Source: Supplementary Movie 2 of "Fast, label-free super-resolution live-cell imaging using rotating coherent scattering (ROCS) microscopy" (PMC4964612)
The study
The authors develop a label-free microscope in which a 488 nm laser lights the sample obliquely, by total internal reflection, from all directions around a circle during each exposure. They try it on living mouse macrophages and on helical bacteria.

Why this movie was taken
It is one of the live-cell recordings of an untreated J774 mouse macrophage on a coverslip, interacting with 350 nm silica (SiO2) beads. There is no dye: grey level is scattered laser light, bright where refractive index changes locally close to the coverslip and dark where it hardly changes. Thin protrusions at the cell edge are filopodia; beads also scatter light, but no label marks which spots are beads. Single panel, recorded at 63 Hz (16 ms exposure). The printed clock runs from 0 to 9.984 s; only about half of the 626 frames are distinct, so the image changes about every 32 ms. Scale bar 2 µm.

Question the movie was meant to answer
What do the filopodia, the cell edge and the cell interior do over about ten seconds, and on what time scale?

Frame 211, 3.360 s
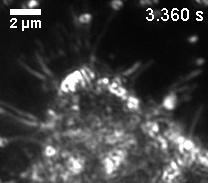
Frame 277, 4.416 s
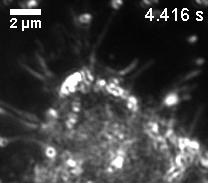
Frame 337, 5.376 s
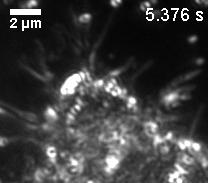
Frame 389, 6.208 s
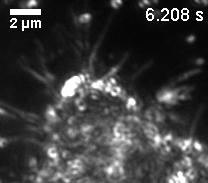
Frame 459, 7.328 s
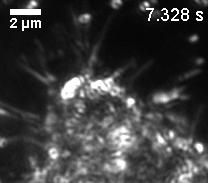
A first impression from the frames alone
The supposed bead has a long axis that turns, so it may not be a single sphere. Frames: the spot is compact near 1.2–2.6 s and steeply elongated at about 3.7 s. It is obliquely elongated at 4.5–5.4 s, nearly parallel to the image's horizontal at 7.3–8.0 s, and oblique again by 9.4–9.98 s. The notes report stretching and displacement but not this ordered change of axis. Known: an isolated sphere lit from all azimuths should have no preferred in-plane axis. Inference: a bead pair, a bead plus a filopodial segment, or a bent membrane tube is rotating. If so, the apparent cellward run from 5.4 to 7.9 s could partly be rotation about an off-centre point rather than pulling.

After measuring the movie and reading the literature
Bright spot stretches while its axis turns
One bright spot beside one macrophage stretches and its long axis turns by about 40 degrees over four seconds while its length changes and its parts slide apart, so it is not a single round bead in this image nor simply a rigid rotating pair, but what it is made of is untested.

What could not be shown comes first. Nothing in this movie labels beads, so the identity of the spot is untested. My test of whether its axis follows the neighbouring filopodia also failed for the turn as a whole: 101 of 191 frames after 3.9 s lie within 5 degrees of a filopodial bearing, which time-shifting or a random axis can match (p about 0.10 and 0.26). The match is good only at 4.6-7.0 s (68 of 75 frames), a window chosen afterwards, and is at chance after 7 s (26 of 94). With a fixed origin the filopodial bearings hardly change while the spot turns, and the match in that window falls to 38 of 75.

What is seen, in one spot of one cell, is an orderly turn. The long axis lies near 50 degrees at 3.7 s, about 30 at 4.4-5.4 s, 9 near 7.5 s and 15-19 afterwards, with aspect ratios up to 2.8. Known rotations are recovered in 6 of 6 trials, and 3 of 3 stationary spots keep their axis. Two details weaken: the early compact phase is clipped by 30-55 pixels, and the return to oblique is only about ten degrees.

The object does not behave like a plain rigid pair. Its length changes from about 390 to 683 nm. Two peaks at 6.8-7.8 s range from about 450 to 840 nm apart, and from 7.2 s the outer stays put while the inner slides towards the cell. I infer a composite, a strong scatterer blended with adjoining filopodium or membrane, at about even odds. Against this, a nearly unrotated rigid patch still matches well across the run (correlation 0.92), so a tilting cluster remains possible.

The first reader's suggestion that the cellward run is rotation is not supported as the main cause. In that one event the centroid moves 628 nm along its axis and 167 nm across while turning 16 degrees; rotation alone needs a 2.4 micrometre radius. Pulling is not proved either.

In other movies, tracked beads in Movie 1 stay compact (0 of 3 usable tracks stretch comparably; Fig. S5). The one large scatterer in Movie 7, apparently the paper's 'diffusing 350 nm bead', is lobed, changes axis and then holds a two-lobed shape (Fig. 4a). So either moving beads image irregularly here or some 'beads' are clusters.

The paper's Movie 2 figures (4d,e, S6, S7) measure another filopodium and never this spot. Bead transport and filopodium motion are known. What remains is one unlabelled measurement, of low interest.

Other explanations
1. Bead pair or small cluster turning, possibly with out-of-plane tilt or an attached filopodium (about 18%). For: the Movie 7 scatterer holds a two-lobed AR-2 shape (1 of 1); rigid-patch correlations 0.87-0.98. Against, for a plain touching pair: changing length and peak spacing up to 840 nm versus 350 nm. The synthetic doublet test was inconclusive.
2. Single bead deformed by defocus, motion or interference (about 17%). For: the lobed, wandering Movie 7 image; spots that are stationary still have AR 1.27-1.74. Against: the axis here is steady for seconds, and Movie 1 tracked beads stay near AR 1.2-1.35.
3. No bead: a bent membrane tube, fold or ruffle (about 12%). For: at frame 1 it is a group of patches. Not separable without a label.
4. Saturation, compression or drift alone (about 3%). Explains the compact phase and perhaps the abruptness near 7.1 s, not the gradual turn at 3.5-7 s.

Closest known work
Nearest: PMC4964612 (source; opened): 350 nm beads carried along filopodia (135-390 nm/s) and fast filopodium bending, same cells and beads. Left as new: only the shape and axis measurement of one unlabelled spot, and that its cellward run is mainly along its axis.
PMC8975811 (passages opened): J774 filopodia-tip motion and thermal motion of 100 nm particles binding at the cell edge by ROCS; in the passages read, no axis analysis.
PMC8960877 (passages opened): beads on extracted filopodia report actin-shaft rotation and retrograde flow; labelled and trapped, unlike here.
PMC5638882 (passages opened): gold nanorods show active rotation then slow directed reorientation during uptake; known rod probes, unlike here.
PMC5299216 (abstract only): retrograde transport of a bead on a lamellipodium.

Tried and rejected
- My own earlier reading that the axis follows the nearest filopodium throughout: withdrawn after the chance test (101 of 191 frames, p about 0.10; fixed origin 75 of 191). Kept only as a post-hoc match in 4.6-7.0 s.
- Correlation of axis with mean bearing, 0.73 / 0.60 / 0.47 (from 2.5 / 3.4 / 4 s): not independent, as bearings were measured from the spot.
- Structure-tensor direction of the mid, low and near windows: unstable, jumps up to about 60 deg between bins and contaminated by the spot; only the top branch is usable.
- Single brightest bearing: switches branch, median offset 16 deg.
- Global drift or optics as cause: rejected.
- Rotation as main cause of the cellward run: rejected.
- Plain rigid 350 nm doublet: disfavoured. Synthetic doublets: inconclusive.
- Premise that a single bead must look round here: unsafe.
- Searches for a turning or handed-over bead on filopodia: no match.

